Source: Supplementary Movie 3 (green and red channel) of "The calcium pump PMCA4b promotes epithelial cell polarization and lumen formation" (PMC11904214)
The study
The authors lower or raise the plasma membrane calcium pump PMCA4b in MCF-7 human breast cancer cells, or express a trafficking mutant of it, and test what this does to cell organisation and vesicle traffic.

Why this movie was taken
It is part of a live uptake assay using wheat germ agglutinin (WGA), a lectin that binds sugars on the cell surface and can be taken in along the endosomal pathway. These MCF-7 cells stably express GFP-PMCA4bLA (green), a form with a changed di-leucine endocytic motif, known from earlier work to be endocytosis-defective. WGA is red. Cells had WGA for 10 min, were washed, kept at 37 °C for 20 min, then filmed by spinning disc confocal for 25 min. One panel, both channels merged; clock 00:00 to 24:45 (read as min:s), about 20 s per frame. Scale bar length not stated. Companion movies show cells with the normal GFP-tagged pump and cells with PMCA4 silenced.

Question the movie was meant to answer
Where in the cells are the WGA-labelled vesicles, how do they move over time, and how does their position relate to the green pump?

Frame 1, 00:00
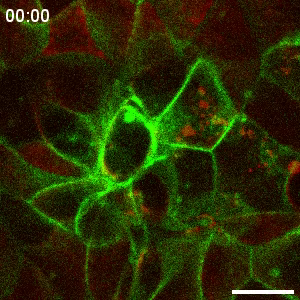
These are MCF-7 cells packed into a sheet, each carrying a calcium pump that uses ATP to push Ca2+ out across the plasma membrane. The normal PMCA4b can be retrieved by endocytosis through its di-leucine motif; earlier work shows that the LA mutant is endocytosis-defective, so it should stay at the surface. Here GFP-PMCA4bLA does outline the cells, strongest along shared borders and where several cells meet, although expression varies widely between neighbours. One very bright cell has a thick pump-rich rim around a dark oval, probably its nucleus or a large lumen-like space, with a compact GFP body against it, so not all of the mutant is clearly at the outer membrane.

WGA reports where bound surface glycoproteins have gone. About 30 min after labelling began, much of it is already internal: the angular cell beside the bright one holds a cluster of WGA vesicles of mixed size, well inside its pump-lined border, probably endosomes at several stages. Most of these lack obvious GFP, but a few near the membrane overlap with it. Some WGA still follows membrane, as along the bright rim. The diffuse WGA-channel haze in other cells is ambiguous. The movie will test whether these vesicles travel inward, cluster or return toward the pump-rich membrane.

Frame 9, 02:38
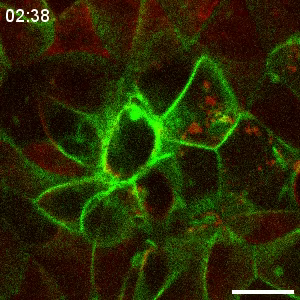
The larger WGA compartments are mostly holding position rather than travelling. In the angular cell, the big cluster and the two vesicles above it keep nearly the same spacing from each other and from the pump-lined border once the shared drift of the whole sheet is discounted. They are probably large endosomes, tethered or confined, while smaller carriers could move too fast to follow at this sampling.

The pump-bearing membrane changes more. Close to that cell's outer corner, the WGA patch gains GFP from about 01:19 and now overlaps it strongly. In the neighbour beyond, an elongated GFP structure appears beside WGA vesicles over the same period. Below the bright cell, a GFP loop opens at a border by about 01:00, then keeps changing shape, suggesting a membrane fold or ruffle. The new overlap could likewise be folded surface membrane, vesicles touching it, some residual uptake of the mutant, or a slight focus shift; it does not prove endocytosis.

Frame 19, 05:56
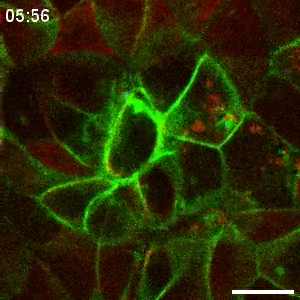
In the angular cell, the large WGA compartments still sit where they were, as endosomes tethered or confined by crowded cytoplasm would. The big cluster and the main vesicles above it keep their spacing, although small WGA puncta begin to gather under the upper ones. Near the outer corner, GFP draws together beneath the WGA patch, which stays elongated and keeps its distance from the border. It could be a membrane infolding pinching together, or endosomes clustering against pump-bearing membrane. In the neighbour beyond, two adjoining WGA vesicles stay separate while the elongated GFP structure shortens into patches.

The clearest WGA change is in the cell below the bright one. Its scattered WGA spots beside a dark oval dim until about 05:16, while a thin WGA line forms along the oval's pump-lined border. Vesicles may be docking there, or a sloping, folded membrane may be turning upright in the focal plane; GFP on that border sharpens too, which favours tilting.

The GFP loop farther down shrinks away, so it was probably a transient fold or left focus. The bright cell's compact GFP body flattens against the rim, suggesting it is continuous with, or pressed onto, that membrane.

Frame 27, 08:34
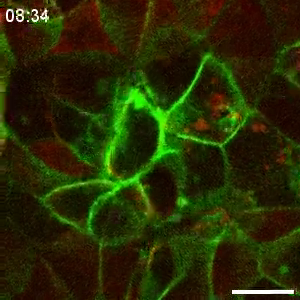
The angular cell keeps its WGA compartments inside the pump-lined border. The large cluster moves only with the drifting sheet, while the vesicles above it and the small puncta beneath them draw into one larger group, and the uppermost vesicle fades. These are probably endosomes docking or fusing locally, though a vesicle leaving focus would also fade. The mixed body near the outer corner persists with WGA and GFP side by side, which argues against a brief chance crossing but doesn't show whether it is still joined to the surface.

In the cell below the bright one, the WGA line along the oval's pump-lined border thickens into a band, about half again as strong as before. WGA in the angular cell stays steady, so a field-wide brightness change doesn't explain it; local docking, delivery or membrane tilt could.

Late in the interval, the bright cell's rim broadens along one side and its GFP spreads over the dark oval, probably because that wall tilts or bulges into the focal plane. GFP also gathers early into a compact spot outside the lower oval's far border and stays, perhaps as a new fold. In the far neighbour, the GFP patches beside WGA fade while the vesicles remain, suggesting contact rather than a stable shared compartment.

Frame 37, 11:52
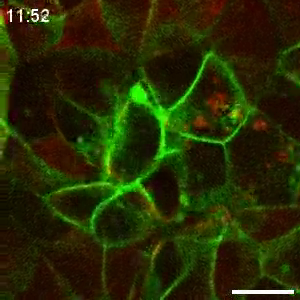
WGA endosomes in the angular cell keep gathering while the pump-bearing membrane remodels. The upper vesicle and nearby puncta pack into a larger, branched group that stays well inside the border, while the big cluster below holds its place. Most remain GFP-poor. The exception is the mixed body near the outer corner, where the GFP arc closes up and WGA and pump now largely overlap. That strengthens the case for a shared or tightly apposed compartment, but not for fresh pump uptake. In the neighbour beyond, the paired WGA vesicles now touch, by docking or fusion. The WGA band on the pump-lined border below the bright cell strengthens further.

In the bright cell, the flattened GFP body rounds into a smooth knob still attached to the rim, so its earlier flattening was reversible. It is probably a membrane protrusion or stack of folds, though a large pump-filled compartment pressed on the rim is possible. From about 10:13 the rim's lower side thins and the border is drawn to a point where it meets the cells below. Uneven junctional pull could do this, as could a tilting wall. In the bright cell's other neighbour, lacy GFP gives way to a few spots without clear WGA.

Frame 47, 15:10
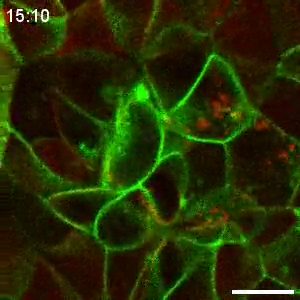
The WGA compartments remain clustered inside the angular cell, with no net movement toward its border. The upper group is a branched chain of adjoining spots, which favours docked or partly fused endosomes over one fully merged compartment, and its lower end comes slightly nearer the big cluster. The mixed body near the outer corner rounds up without losing much WGA area, and WGA and pump still overlap while the GFP around it drops. That GFP was probably adjacent folded membrane rather than vesicle content, although the nearby border also broadens and dims, as a tilting wall would.

The bright cell's lower border gradually thins into a smooth, taut line, and an arched pump-lined membrane becomes continuous around the dark oval beside it. WGA already outlined that oval, so the membrane was probably there before and its pump-bearing part has turned edge-on. Junctional tension may straighten the borders, but tilt is as likely; the WGA outlines show no matching field-wide gain in focus. Along the opposite wall, GFP again spreads over the bright cell's dark oval. In the neighbour beyond that wall, scattered GFP spots join into a small hook from about 12:32, still without clear WGA, perhaps a curled membrane fold.

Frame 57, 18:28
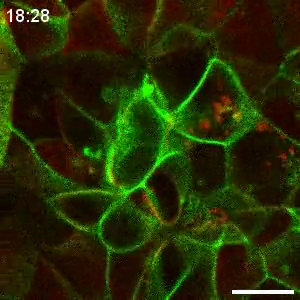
The WGA compartments stay inside the angular cell, with no sign of bulk return to the surface, but they are not quite static: the upper group extends further toward the big cluster. The mixed body near the outer corner is now a compact, rounded spot with WGA and pump overlapping, separate from the nearby border. After more than 15 minutes, this favours a real shared compartment or very tight apposition. Smaller WGA puncta on the side of the upper group facing it also carry some GFP, so it is the strongest case rather than the only one.

The bright cell's membrane keeps changing shape. Its lower end rounds off by about 16:10, its knob later gains a short tip, and GFP with some WGA builds at the junction with the angular cell, perhaps as folds gather there. Its wall below that junction loses sharp GFP while WGA still outlines it, so the wall persists; the arch beside it fades as well, pointing to wall tilt more than lost tension. Increasing image grain makes diffuse GFP gains unreliable. In the other neighbour, the GFP hook contracts into a brighter curl, still largely without WGA.

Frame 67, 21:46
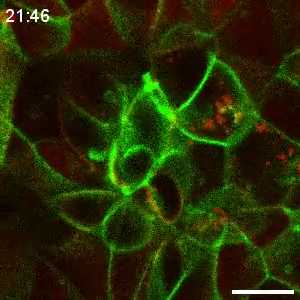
The bright cell now shows a separate pump-lined compartment at its lower end. A faint GFP arc appears there by about 19:08, strengthens, and closes into a nearly complete ring against the lower border by 21:46, about half the scale bar across. GFP haze also separates this round space from the dark region above, so the earlier reading of one nucleus or lumen-like space looks too simple. The ring carries no detectable WGA although the cell's outer wall beside it still does. That gives no support for an origin in WGA-labelled endosomes and makes a simple infolding of that labelled wall less likely. An intracellular lumen, a pocket of unlabelled surface, or a neighbour's bulge entering the focal plane remain possible.

The same cell's wall between knob and angular cell thickens into a straight GFP band, and the nearby curl unrolls into a short rod, as a flexible membrane fold might.

In the angular cell, the lower end of the upper WGA group comes almost into contact with the big cluster, so endosomes are still gathering. The mixed spot persists, and small puncta at the group's near edge also carry GFP.

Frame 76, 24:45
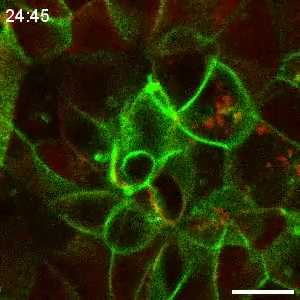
The bright cell's pump-lined compartment sharpens into a smooth, almost continuous ring, while its interior loses GFP haze. Its far side is now clearly separate from the cell's rim, but its lower side still merges with the border. It looks like a rounded lumen or surface pocket, though a neighbour's bulge coming into focus remains possible. WGA still lines the cell's outer wall but is absent from the ring, so this membrane probably did not come straight from that labelled surface, although surface hidden from the lectin is not excluded.

Toward the angular cell, the thick GFP band thins and separates into two strands with a narrow gap, so it was probably closely stacked or folded membrane. The neighbour's rod contracts to a compact spot, and the angular cell's outer wall bows outward.

That cell's WGA vesicles now form a compact group, with the upper part almost touching the big cluster. Most are pump-poor, as expected if the mutant stays at the surface; the mixed spot and small puncta beside it are the exceptions. They show no bulk return to the border, while the cell below the bright one keeps its WGA band on a pump-lined border. Attributing any of this to the mutation needs the normal-pump movie.

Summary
PMCA4b uses ATP to push Ca2+ out across the plasma membrane. Earlier work shows that the LA mutant has impaired endocytosis and high surface expression (PMC8002435), while WGA-bound glycoproteins can still be internalised. At 00:00, GFP-PMCA4bLA mainly outlines the cells, and WGA already fills vesicles inside the angular cell. These stay in the same part of the cell but gather: from about 05:30 the upper vesicles and small puncta join into one group, and by 21:46 it almost touches the big cluster.

A mixed WGA and GFP patch near that cell's outer corner overlaps from the start and rounds from a bar into a compact spot by 18:28. In the cell below the bright one, scattered WGA spots give way between 02:38 and 08:34 to a band along a pump-lined border, and WGA there roughly triples from its low at 05:16 to 21:07.

The bright cell's membrane also changes. Its GFP body flattens (05:56), rounds into a knob (11:52) and gains a tip (18:28), and a pump-lined ring closes between 19:08 and 24:45. Wall tilt probably contributes to some of this.

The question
This movie answers the question partly. In the angular cell, WGA vesicles lie inside the pump-lined border, gather locally and show no return to the surface (00:00, 11:52, 24:45). Most lack obvious pump, consistent with the mutant staying at the membrane. The mixed spot, and later small puncta beside it, are exceptions. Vesicles in the neighbour beyond stay local, with only passing GFP contact. WGA also faintly outlines many cells, so not all label is internal. Fast or small carriers would be missed at 20 s sampling in one plane.

In the single normal-pump field, WGA also gathers in clusters near pump-rich junctions, and one cluster carries more pump across its area than any here, but others carry little extra. The PMCA4-silenced field shows WGA on cell outlines and in many fine puncta. One field each cannot assign these differences to the pump.

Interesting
1. The bright cell forms a pump-lined ring (21:46–24:45), about half the scale bar across, without detectable WGA although its outer wall is labelled. It could be an intracellular lumen, unlabelled surface or a neighbour's bulge. I'm confident of the ring, but not of its origin. Z-stacks, an extracellular dye and apical markers would separate these.

2. One WGA spot keeps overlapping GFP (00:00–24:45). It could be residual uptake of the mutant, a membrane infolding or two apposed compartments. Persistent overlap is fairly certain; a shared compartment is only plausible. A surface-quenchable tag on the pump, endosome markers and electron microscopy could test this.

3. WGA builds up on one pump-bearing border below the bright cell (02:38–21:07), while WGA in the angular cell stays nearly constant. This could be vesicles docking or delivering to that membrane, lectin trapped between cells, or a folded wall turning upright. I'm confident of the change, but not of the cause. Z-stacks, and removing surface WGA with a competing sugar, would help.

